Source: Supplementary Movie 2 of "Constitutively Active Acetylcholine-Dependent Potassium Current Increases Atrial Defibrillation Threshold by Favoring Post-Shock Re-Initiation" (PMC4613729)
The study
The authors grow confluent monolayers of neonatal rat atrial cardiomyocytes on 15-mm coverslips as a 2D model of atrial fibrillation. They induce reentrant activity by burst pacing, apply electric shocks of different voltages, and test what the constitutively active acetylcholine-dependent potassium current does to defibrillation.

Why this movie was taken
It is one of a set showing how cultures respond to a shock during reentry. Voltage is optically mapped with the dye di-4-ANEPPS. Left panel: optical signal intensity, from low (blue) through grey, green and yellow to high (red). Right panel: the phase of the same culture, colour-coded from -π to π; a point surrounded by all phase colours is a phase singularity (PS). The thin line on the phase map is not explained. Shocks are biphasic, from two parallel electrodes 11 mm apart. The voltage and any drug or vector treatment in this movie are not stated. A title card comes first; a clock in ms is printed at lower left. No scale bar.

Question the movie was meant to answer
How do the activation and phase patterns, including any phase singularity, behave before, during and after the shock?

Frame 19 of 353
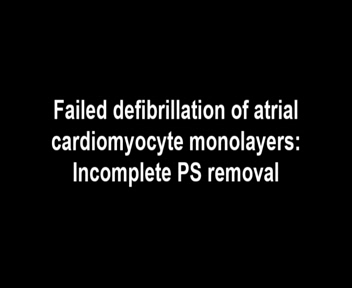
The system is a confluent sheet of neonatal rat atrial cardiomyocytes, joined by gap junctions so that each depolarising cell passes current to its neighbours and brings them to threshold. Sodium influx typically drives the upstroke, L-type calcium current supports the plateau, and potassium currents, here including the constitutively active acetylcholine-dependent one, repolarise the membrane. A cell that has just fired is refractory, so an ordinary wave crosses the sheet once and dies at the edge. A broken wave can instead curl around its free end and keep re-exciting tissue that has recovered. That pivot is the phase singularity, where all stages of the action potential cycle meet. Extra potassium current shortens the action potential and hyperpolarises the cells, which in other cardiac models lets rotors turn faster and more stably.

The shock tests whether an imposed field can excite or prolong refractoriness in enough cells to abolish every pivot; any that survives could restart reentry.

No cells are visible yet, so the culture's electrical state cannot be judged. The title card announces failed defibrillation with incomplete removal of singularities: this is the authors' conclusion, which the maps must still show.

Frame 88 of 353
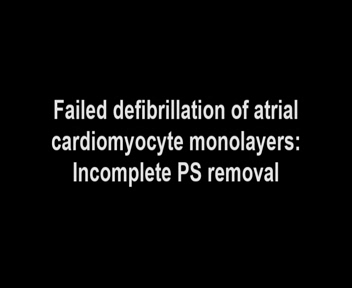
The cardiomyocyte sheet has still not been shown: only the title card is on screen, now starting to fade, so this interval says nothing about membrane voltage, rotor number or the response to the shock. No recording time has passed for the culture either, since the millisecond clock has not appeared.

When the maps open, the first thing to establish is how many phase singularities the sheet holds before the shock and which way each one turns. In a continuous excitable sheet, singularities generally arise and vanish in pairs of opposite rotation, or are lost singly at the culture's edge. "Incomplete removal" would therefore require at least one original pivot to be followed through the shock. A pivot that reappears elsewhere after a quiet gap would instead point to new wavebreak, a different mode of failure.

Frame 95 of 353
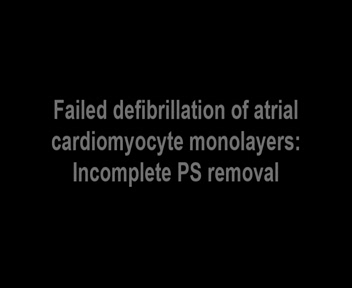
The atrial cardiomyocyte sheet is still out of view. Only the title card is fading, and the dimming is an editing transition rather than a loss of di-4-ANEPPS signal, so nothing can be said yet about excitation, recovery or rotor number.

One point will matter once the maps open. A biphasic field shock does not act on every cell alike: in other cardiac preparations it depolarises some regions and hyperpolarises others, mainly near electrodes, tissue edges and breaks in coupling, and the second phase partly reverses that pattern. Its effect also depends on the stage each cell has reached, since recovered cells can be excited while refractory ones may only have their action potentials prolonged. Around a pivot all those stages lie side by side, so a shock could plausibly erase one singularity and merely displace another. Whether that happens here remains to be seen.

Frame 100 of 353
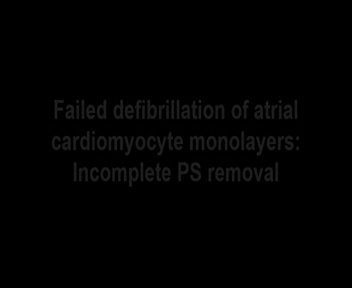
The cardiomyocyte sheet is still not on screen; the title card has faded almost to black, and brightening the frame reveals only its lettering, with no voltage or phase map beneath. The culture's excitation, recovery and rotor count therefore remain unknown, and no recording time has passed for the cells.

When the maps open, the two panels should be read together. The di-4-ANEPPS signal reports membrane potential, but the same intermediate voltage occurs on both the upstroke and the repolarising limb of an action potential, so intensity alone cannot tell a cell that is firing from one that is recovering. Phase separates those two states, which is why a pivot is easier to identify there. During the shock itself, phase may be less trustworthy, because field-imposed polarisation is not part of the cells' own cycle.

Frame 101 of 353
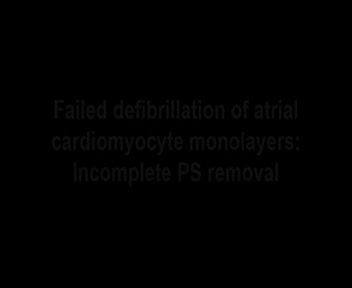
The atrial cardiomyocyte sheet has still not come into view: only the last trace of the title card fades over this single frame, so the cells' voltage, phase and number of pivots remain unknown, and the dimming says nothing about repolarisation or quiescence.

One caution can be carried into the maps. Losing some singularities need not bring the culture closer to rest. In a sheet with several rotors, each drives only the territory its waves reach before they collide with a neighbour's and annihilate, because the tissue behind each front is refractory. If a shock removed all but one rotor, that survivor could probably spread its waves into the vacated tissue and re-excite the whole sheet. Failure would then look like simpler, more orderly reentry rather than unchanged activity, so rotor count and persistence of reentry should be judged separately.

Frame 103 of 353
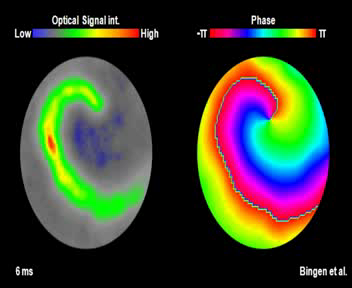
The atrial sheet is already in reentry, driven by one rotor. A single curved arm of depolarised cells winds from a free end near the upper centre around to the opposite edge, and all phases meet at one singularity beside that end. Only one pivot is present, so its partner may have been lost at the culture's edge, and the multi-rotor scenario I raised earlier does not describe this starting state.

The thin line follows the jump from π to -π and the arm's outer edge, so it probably marks the activation front. Cells outside it are late in their cycle and about to be re-excited, while those inside are just past their upstroke and recovering. This arrangement predicts outward spread and clockwise rotation, which later frames must confirm. The narrow arm leaves much recovered tissue ahead, consistent with short action potentials, although signal filtering could also narrow it. No shock effect is evident at 6 ms.

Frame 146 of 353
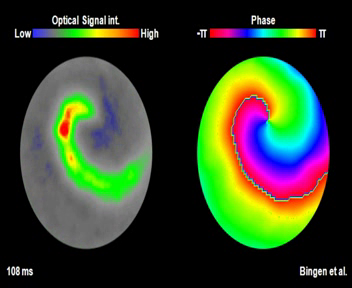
The atrial sheet sustains reentry through one stable rotor, completing nearly two clockwise turns in 102 ms. The depolarised arm sweeps around the singularity while its outer part travels to the culture's edge and dies out, with no cells left to excite. The free end meanwhile turns into recovered tissue and starts the next arm. This confirms the predicted outward spread and rotation.

The pattern nearly repeats after 54 ms, so each cycle lasts about 55 ms (roughly 18 per second). Cells must therefore recover enough to fire again within that time, which requires a short refractory period. Strong potassium current, including the constitutive acetylcholine-dependent one, probably contributes, though this movie does not isolate it.

The singularity moves only slightly, with no wavebreak or second pivot, so the rotor neither drifts to the edge nor fragments. No shock response is visible yet: this is the baseline against which a displaced or newly formed pivot can be judged.

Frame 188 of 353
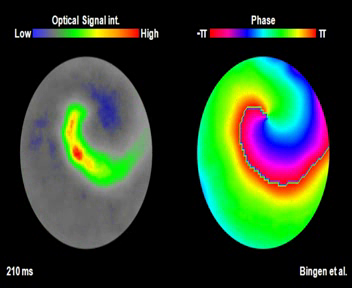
The rotor keeps the atrial sheet in steady reentry, completing almost two more clockwise turns in 102 ms around one singularity that shifts only slightly. At 138 and 192 ms the outer arm is leaving at the culture's edge while the inner tip is already sweeping below the pivot, so each wave ends at the edge without stopping the source. The cycle remains about 55 ms across successive turns, which suggests that refractoriness and conduction are steady from beat to beat.

The cells with the lowest signal lie just behind the arm and follow it around the pivot. These cells have probably just repolarised to their most negative potential, as strong potassium current would favour, although signal filtering can also produce such an undershoot. Either way, the tip keeps finding excitable tissue ahead.

Neither map shows a shock response up to 210 ms, so spontaneous termination looks unlikely and any later abrupt change will stand out against this rhythm.

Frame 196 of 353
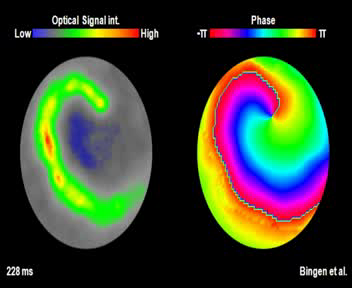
The rotor drives another third of a clockwise turn in 18 ms, keeping the atrial sheet on its 55 ms rhythm. The arm's tip swings over the pivot from upper left to upper right, while the rest of the arm spreads outward. The single singularity barely moves, and neither map shows a shock response by 228 ms.

The front advances about a fifth of the culture's diameter both sideways and downward, so conduction is similar in these two directions. If the oval spans the whole 15 mm coverslip, that is roughly 16 cm/s and successive arms would be about 9 mm apart, which explains why the sheet holds little more than one arm. Near the pivot, the tightly curved tip covers less ground, as expected where few depolarised cells must supply current to many resting ones.

The lowest-signal cells again trail the arm, moving from the pivot's upper right to its lower left. Recovery therefore still follows each activation in order.

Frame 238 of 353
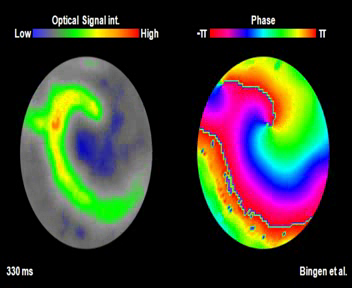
The shock excites most of the atrial sheet but fails to remove its rotor. Between 246 and 258 ms, the recovered centre depolarises almost together, far faster than conduction could explain, until nearly three-quarters of the sheet is depolarised. By 276 ms it has fallen to low signal at nearly uniform phase, the collective repolarisation expected after real excitation.

A crescent at the upper right, where the arm had just passed, stays unexcited, probably because its cells were refractory. The original singularity persists at its inner end, while a second one of opposite rotation sits at its outer end near the top edge, clear from about 252 ms. As the crescent recovers, activation enters it from the just-excited cells bordering it (264–276 ms). The front crosses to the right edge, where the second singularity is lost by 294 ms, and curls around the original pivot into the resting centre. A full clockwise spiral has regrown by 330 ms, close to the old 55 ms rhythm.

This is survival of the original pivot, shifted by up to about 2 mm if the oval spans 15 mm, rather than reappearance after quiescence. Cells at the top edge stay depolarised for about 50 ms, perhaps a direct field effect. A small front along the upper-left edge, with its own marginal singularity, joins the arm; isolated phase specks elsewhere are probably noise.

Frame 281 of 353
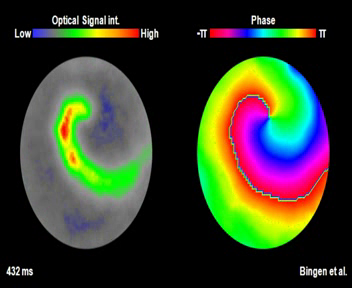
The surviving rotor recaptures the whole atrial sheet, making nearly two clockwise turns in 102 ms around a single, almost stationary singularity. Comparing 360 with 414 ms, and 378 with 432 ms, the arm has not quite regained its earlier position after 54 ms. The cycle is therefore at most a few milliseconds longer than before the shock, too small a difference to interpret.

The shock's imprint on the activation pattern is largely erased within one turn. Cells at the upper-left edge, which had fired early, were already further into recovery when the main arm arrived and were probably refractory, leaving a gap in it at 342 ms. By 360 ms phase there is smooth, and at 396 ms the next arm runs unbroken along that side. The marginal singularity there therefore did not become a second rotor. One trace remains: a patch at the top edge, which gave almost no signal before the shock, now brightens as each wave passes, less strongly the second time. Whether its cells changed or the field altered the dye signal cannot be told.

Defibrillation has thus failed in this interval: ordinary conduction from one intact pivot resets the tissue the shock had synchronised.

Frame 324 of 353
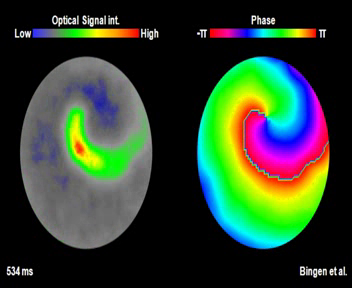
The surviving rotor has settled back into steady reentry, making nearly two more clockwise turns in 102 ms around one almost stationary singularity. The maps at 480 and 534 ms nearly superimpose, while the arm at 498 ms lags slightly behind its 444 ms position. The cycle is therefore still about 55 ms, with no progressive slowing that would suggest approaching termination.

Almost 290 ms, or about five cycles, after the shock, the opposite-rotation singularity it produced has left no successor and no wavebreak is visible, so the failure is lasting rather than a brief escape. The pivot may be held by a local irregularity in the sheet, or it may be a freely turning but stable spiral, helped by short action potentials; this movie cannot separate the two.

The arm fades at the right edge on every turn, yet the phase front usually continues there. Those cells probably still conduct but give a weaker signal, through lower cell density, uneven dye or illumination.

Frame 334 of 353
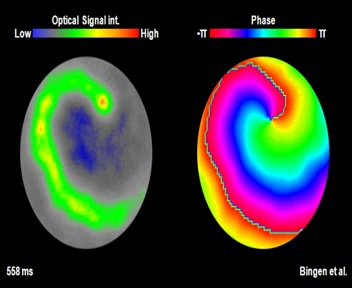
The surviving rotor still conducts as it did before the shock. In 24 ms, the arm turns clockwise by roughly two-fifths of a cycle, its tip swinging over the pivot from upper left to upper right, while the singularity barely moves. The front advances a little over a quarter of the culture's diameter both downward and sideways, or about 17–18 cm/s if the oval spans 15 mm. That matches the earlier 16 cm/s within the 6 ms timing error, so any effect of the shock on sodium current or gap-junction coupling was probably transient or too small to measure here.

Cells toward the left edge show why the wave keeps finding excitable tissue. Their signal is low at 534 ms, returns to an intermediate level by about 546 ms, and the front crosses them almost at once, so they are depolarised at 552–558 ms. Recovery thus finishes just ahead of each arm, although signal filtering may contribute to the low. No second pivot or wavebreak appears.

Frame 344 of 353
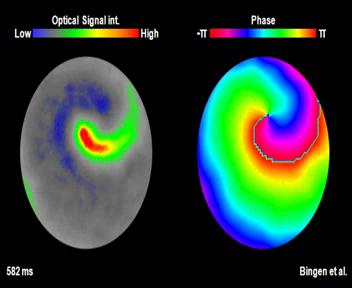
The rotor hands over from one wave to the next, which is how it keeps the atrial sheet in reentry. Between 558 and 582 ms the old front runs off the left and lower edges, leaving only a sliver of cells at the left margin still repolarising. The inner tip meanwhile swings clockwise from the pivot's upper right, beneath it, to its lower left, entering tissue whose phase shows it is late in recovery.

Cells beside the pivot show how quickly the membrane is restored. Those at the tip at 558 ms fall to the lowest signal by 582 ms, while some lowest-signal cells below and left of the pivot become strongly depolarised over the same 24 ms. Peak to trough and trough to re-excitation thus each take under half of the 55 ms cycle, consistent with strong repolarising potassium current, though filtering may deepen the trough.

The singularity barely moves and no wavebreak appears, so the wave's loss at the edge leaves its source intact.

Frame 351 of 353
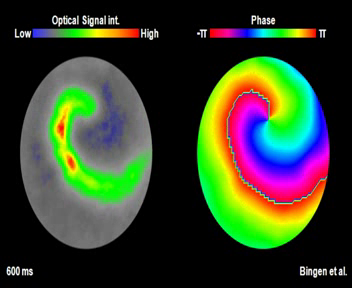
The surviving rotor launches another full wave, completing about a third of a clockwise turn in 18 ms. The tip swings from the pivot's lower left to above it as the short hook of depolarised cells lengthens into an arm reaching the right edge. The front advances about a fifth of the culture both left and down, so conduction remains near its earlier 17–18 cm/s.

Cells left of the pivot go from lowest signal at 582 ms to depolarised at 600 ms, so they recover excitability within 18 ms of the trough. Peak signal weakens and splits into two patches as the arm crosses this side, perhaps because some cells are incompletely recovered, though uneven dye could do the same.

About 340 ms, or six cycles, after the shock, one nearly stationary singularity still drives the sheet. Exciting most cells was therefore not enough: the shock left the pivot intact, probably because refractory cells beside it preserved the phase gradient it needed.

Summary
The atrial cardiomyocytes pass excitation to their neighbours, and each stays refractory briefly after firing. A broken wave can therefore curl around its free end and keep re-entering recovered cells. From 6 ms, a single clockwise rotor drove the sheet. It turned about every 55 ms around an almost stationary singularity, and each arm died at the culture's edge while its tip started the next. Such fast cycling requires rapid recovery, probably helped by strong potassium current: in cultures of this type, blocking the constitutive current nearly tripled action potential duration and ended reentry (PMC4917258).

Between 246 and 258 ms, the shock depolarised a broad central territory almost together, and by 276 ms it had repolarised at nearly uniform phase. A crescent at the upper right, just behind the arm and probably refractory, kept graded phases. The original singularity lay at its inner end, and a second, of opposite rotation, at its outer end near the top edge. As the crescent recovered, activation entered it from the just-excited cells around it. The second singularity was lost at the edge by 294 ms, while the front curled around the original pivot into the recovered centre and rebuilt a spiral by 330 ms. That rotor re-entrained the sheet within about one turn and was still running at 600 ms.

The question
This movie answers the question clearly for this one culture. Before the shock (6–228 ms, frames 103–196), one rotor turned steadily around one singularity. During and just after it (246–330 ms, up to frame 238), most tissue was synchronised, but the singularity persisted, displaced by up to about 2 mm, and was briefly joined by an opposite one. Afterwards (to 600 ms, frames 281–351), the same clockwise spiral drove the whole sheet at about its old rate, so defibrillation failed. Because only one lasting rotor was present, "incomplete removal" here means its survival. In the authors' companion movie of a successful shock, by contrast, no singularity remained soon after the shock and reentry stopped. Phase is least reliable during the shock, and why the pivot survived remains an inference. The movie cannot show the role of voltage or acetylcholine-dependent current.

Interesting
1. The shock barely changed the rotor's lasting timing. Maps at 210 and 534 ms, 324 ms or about six normal cycles apart, agree to about 2 ms. The pivot may have been shielded from resetting. I am moderately sure, given 6 ms sampling and one shock. Delivering shocks at different rotor phases and measuring the timing shift would test this.

2. The singularity returned to almost the same place. A local defect in coupling or cell density could anchor it, or the spiral may simply be stable. The position is clear; the cause is not. Re-inducing reentry in the same culture, then imaging connexin 43 and cell density there, would help separate these.

3. The arm's signal weakens at the right edge each turn, although the phase front usually continues. Those cells may fire smaller action potentials, or carry less dye or light. I am unsure which. Pacing the culture slowly, comparing fractional signals and staining the cells would distinguish these.

